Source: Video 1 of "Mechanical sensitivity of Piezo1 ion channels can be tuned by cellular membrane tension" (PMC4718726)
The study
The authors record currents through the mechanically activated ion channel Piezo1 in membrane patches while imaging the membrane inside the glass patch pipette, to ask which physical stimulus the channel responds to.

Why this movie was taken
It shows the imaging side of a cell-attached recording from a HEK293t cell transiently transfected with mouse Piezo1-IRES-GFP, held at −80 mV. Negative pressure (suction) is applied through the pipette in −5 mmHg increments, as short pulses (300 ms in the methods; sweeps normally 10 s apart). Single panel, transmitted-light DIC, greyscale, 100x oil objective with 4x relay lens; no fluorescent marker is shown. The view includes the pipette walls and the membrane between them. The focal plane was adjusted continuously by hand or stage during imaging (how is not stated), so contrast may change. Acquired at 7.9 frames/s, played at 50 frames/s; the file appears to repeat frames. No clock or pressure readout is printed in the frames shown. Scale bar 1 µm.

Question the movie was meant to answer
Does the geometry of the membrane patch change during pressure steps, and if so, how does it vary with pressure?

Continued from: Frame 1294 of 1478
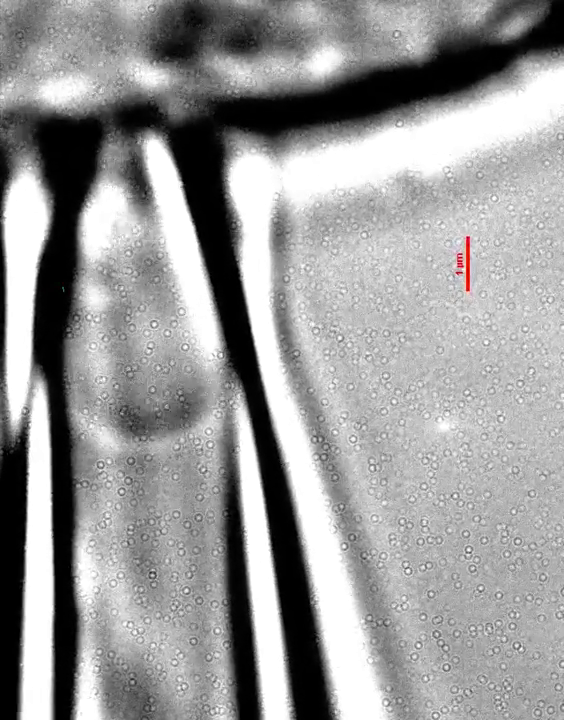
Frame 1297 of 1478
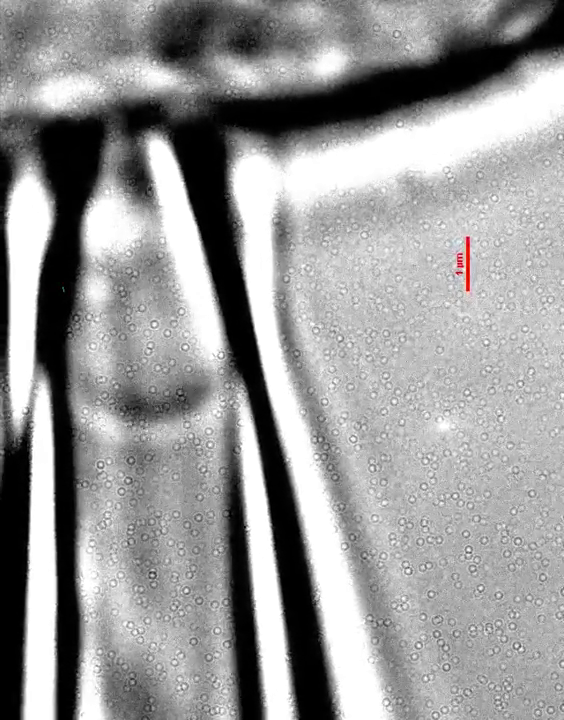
The patch is recoiling from its furthest excursion, so the suction step has most likely just ended. Within at most a few acquired images, its middle springs back about 0.23 µm toward the tip and the bow shrinks from roughly 0.8 µm to roughly 0.65 µm, while the glass outlines barely change. The flanks come back almost as far, about 0.2 µm, so the patch is partly sliding or shifting back as a whole as well as flattening. The bright spot in the cytoplasm moves back about 0.1 µm in the same direction. This supports the earlier idea that the cell's contents were drawn along with the membrane, and the return suggests an elastic link through cytoplasm and cortex.

The radius relaxes only from about 1.5 to about 1.7 µm. Tension should nevertheless fall steeply, because the pressure drop outweighs the flatter curve if suction is indeed off. Close to two thirds of the displacement remains, so recovery is incomplete. As after frame 898, a fast elastic phase is probably giving way to a slower one, limited by cortical drag and by membrane refolding or sliding back past the rim. Lasting slippage cannot be judged yet.

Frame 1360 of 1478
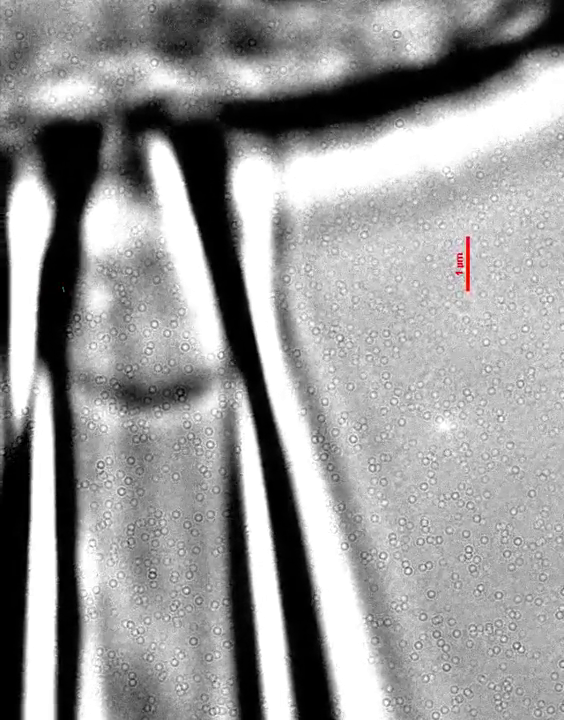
The patch relaxes further from its largest displacement but levels off short of where it started, and no new pulse interrupts it. Its middle moves another 0.25 µm back toward the tip, with a time constant of about 2.5 s if each frame is one acquired image, while the bow shrinks from roughly 0.65 to about 0.45 µm, near its value before the pulse. The flanks move back about 0.2 µm with it.

The decelerating return supports a viscous phase after the elastic recoil, probably with cytoplasm and cortex flowing back while membrane refolds or slides past the rim. By the current frame, however, the movement has almost stopped with the middle and flanks both about 0.15 µm further toward the shank than before the pulse. Because the curvature has recovered while the position has not, the whole patch seems to have advanced, as if its rim crept along the glass and re-anchored. The glass outlines change little here, so focus is unlikely to explain all of it.

The bright spot in the cytoplasm drifts about 0.1 µm toward the shank while the membrane moves the other way. This weakens a simple elastic link: the contents may be creeping up the pipette behind the advancing rim, or rearranging independently.

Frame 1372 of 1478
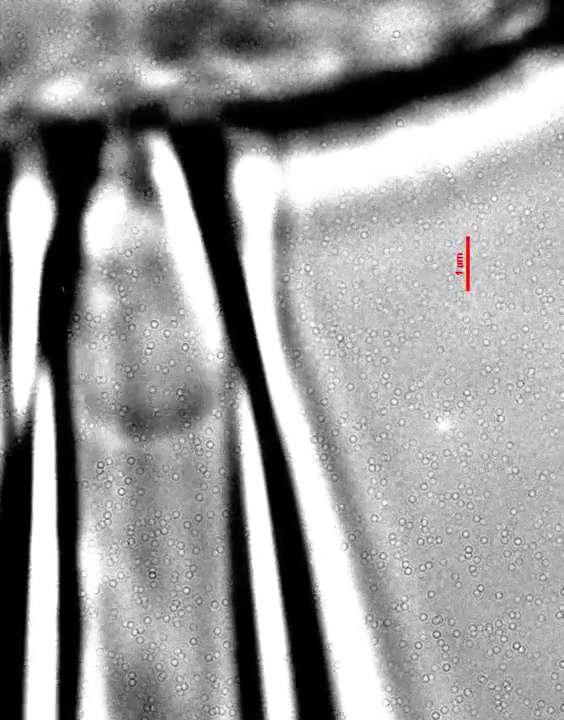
The patch domes toward the shank again after resting through most of the interval at a bow of about 0.45 µm. Between the last two sampled moments its middle moves about 0.45 µm up the pipette and the bow reaches roughly 0.6 µm. The glass outlines hold still, so this is very probably the next suction pulse. It comes 78 frames after the dome at frame 1294, in step with the regular series and close to the spacing of 10 s sweeps if each frame is one acquired image.

The membrane near the walls moves about 0.4 µm, nearly as far as the middle, so most of this response looks like the whole patch being drawn up the lumen rather than further bending. That would fit a patch whose curvature is already near its limit and whose hold on the glass is yielding under suction. The membrane appears as a broad, faint band, though, probably because it is moving during the exposure or curves steeply through the focal plane, so its flanks are uncertain. The dome may be caught while rising or recoiling, and its tension cannot be ranked. The bright spot in the cytoplasm barely moves, further weakening the idea of tight coupling to the membrane.

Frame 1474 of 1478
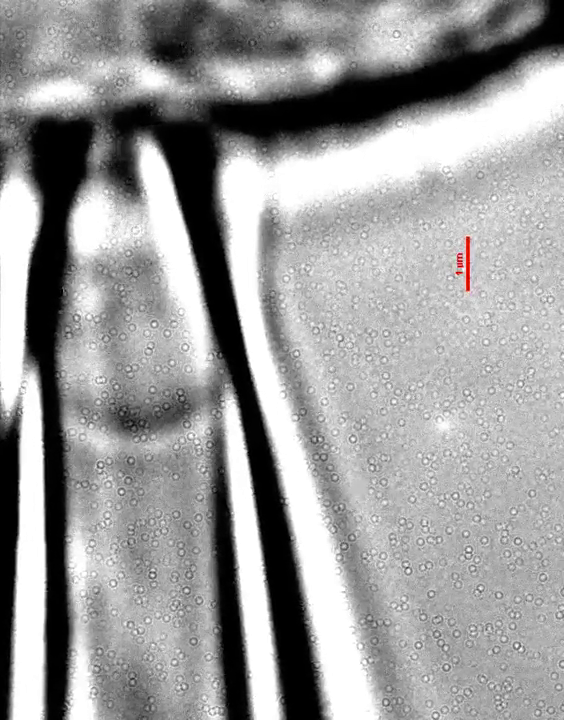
The patch recovers from the dome at frame 1372, then responds to one last pulse that carries it further up the pipette than any before. Its middle falls back about 0.3 µm, mostly within the first seconds, and levels off at a bow of about 0.5 µm, roughly 0.15 µm further toward the shank than before that pulse. This again leaves the patch advanced along the glass.

At frame 1453, on schedule, the middle jumps about 0.6 µm and the flanks nearly as much. The bow deepens little, to roughly 0.65 µm, so the membrane seems mainly to slide up the lumen, though the line is faint and blurred at this moment. About a third of the displacement recoils within three frames, and the rest decays quickly at first and then slowly.

By the current frame, some 20 frames after the peak, the middle is still about 0.2 µm beyond its last resting place and the bow about 0.55 µm. Part of this is unfinished viscous recovery; part may become lasting creep, with membrane drawn in or the rim re-anchored. Patch geometry clearly changes under suction: domes grow over the early pulses, reach a radius near half the lumen width, and later ones mostly shift the patch. Curvature alone reveals neither tension nor Piezo1 opening.

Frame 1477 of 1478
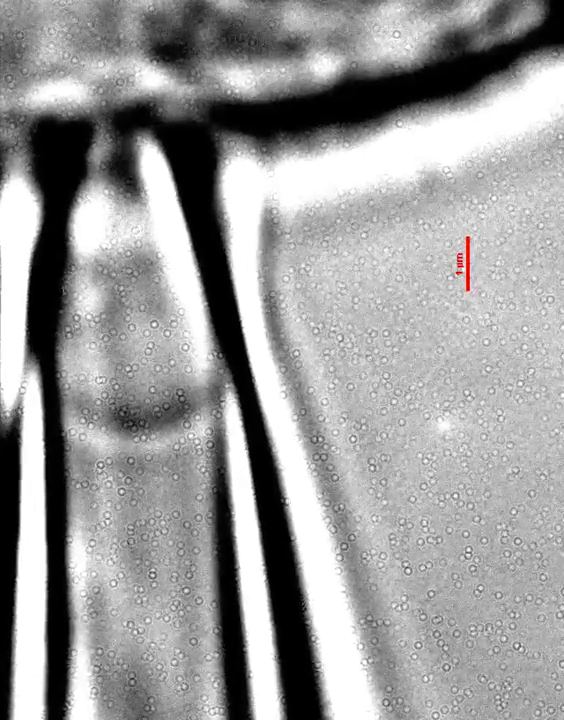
The patch does not measurably change over these last few images, at most about 0.4 s of recording if each frame is one acquired image. Its middle stays bowed toward the shank by roughly 0.5 µm, and its rim meets the glass at the same depth. The cytoplasm behind it shows no flow.

A stationary dome means that any fast elastic recoil is already over. The remaining curvature is either relaxing too slowly to detect here, through viscous cortex and membrane sliding past the rim, or has become a new resting shape with extra membrane drawn in. The movie ends before the next pulse would be due, at about frame 1530, so it cannot separate slow recovery from lasting creep. The patch still spans the lumen, which suggests that the membrane and its adhesion to the glass survived the pressure series, though only the current recording could confirm the electrical seal.

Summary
A HEK293t cell's membrane patch, carrying Piezo1 channels that DIC cannot show, spans the pipette lumen, anchored by adhesion to glass. Suction pulls it toward the shank; membrane, cortex and adhesion resist. Taking each frame as one acquired image, the movie lasts about 187 s.

The patch starts almost flat (frame 1, 0 s), with a radius of about 7 µm. From frame 106 (13 s) to frame 1453 (184 s) it domes 18 times, about every 79 frames, or 10 s, matching the sweep interval. Its middle moves about 0.13 µm in the first detectable pulse, 0.33 µm by frame 343 (43 s), 0.47 µm by frame 739 (93 s) and about 0.6 µm in the largest later ones (frames 898, 1294 and 1453). Each dome recoils partly within about 0.4 s, then over several seconds, probably through viscous drag. Up to about frame 890 the patch returns close to its starting depth; afterwards it comes to rest further up the pipette and more curved, with a bow of about 0.55 µm at the end (frame 1477, 187 s).

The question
Patch geometry does change during the presumed pressure steps: the membrane bends from a shallow curve into a dome and recoils, while the glass outlines hardly change (frames 895–901 and 1291–1297, for example). The change is graded at first. The radius at the sampled peak falls from about 3.5 µm at frame 106 to 1.8 µm by frame 502, and from frame 661 it stays at about 1.5–1.9 µm, near half the lumen width (1.4 µm). This is what a cap approaching a hemisphere should do if suction grew stepwise: early steps mostly change curvature, whereas later ones should mostly raise tension. For scale, at this radius the tension that half-activates mouse Piezo1 in Neuro2A cells, about 2.3 mN/m (PMC8555984), would correspond to roughly 20 mmHg, ignoring resting tension. But no pressure is printed, each 300 ms pulse was caught at one uncertain phase, and focus varied. Neither an exact pressure-curvature relation nor the stimulus that opens Piezo1 can be read here.

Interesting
1. The patch creeps up the pipette late in the series. Its resting middle advances about 0.6 µm between frames 890 and 1450, and the rim perhaps 0.4 µm, with the flanks moving nearly as far as the middle in the last three pulses. Such creep under pressure steps is known in other recordings (PMC8555984). Fairly sure of the advance, less of the rim's share; refocusing contributes. Test with fixed-focus imaging and fiducials on the glass, or by varying adhesion.

2. Recoil has a fast and a slow phase after nearly every pulse, the slow one with a time constant of roughly 2.5–7 s, far longer than the pulse. Cortex and cytoplasmic flow may set it. Sure of the two phases, unsure of the cause. Test with faster imaging, recorded pressure and actin disruption; compare the timing with Piezo1 current decay.

3. The domes at frames 898 and 1294 imply roughly 25–45% more area than at rest just before, if they are spherical caps. That far exceeds the few percent a bilayer can stretch, so folds or inflow probably supply membrane, which could also change Piezo1 density. Moderately sure. Test with a membrane dye and fluorescently tagged Piezo1 during steps.

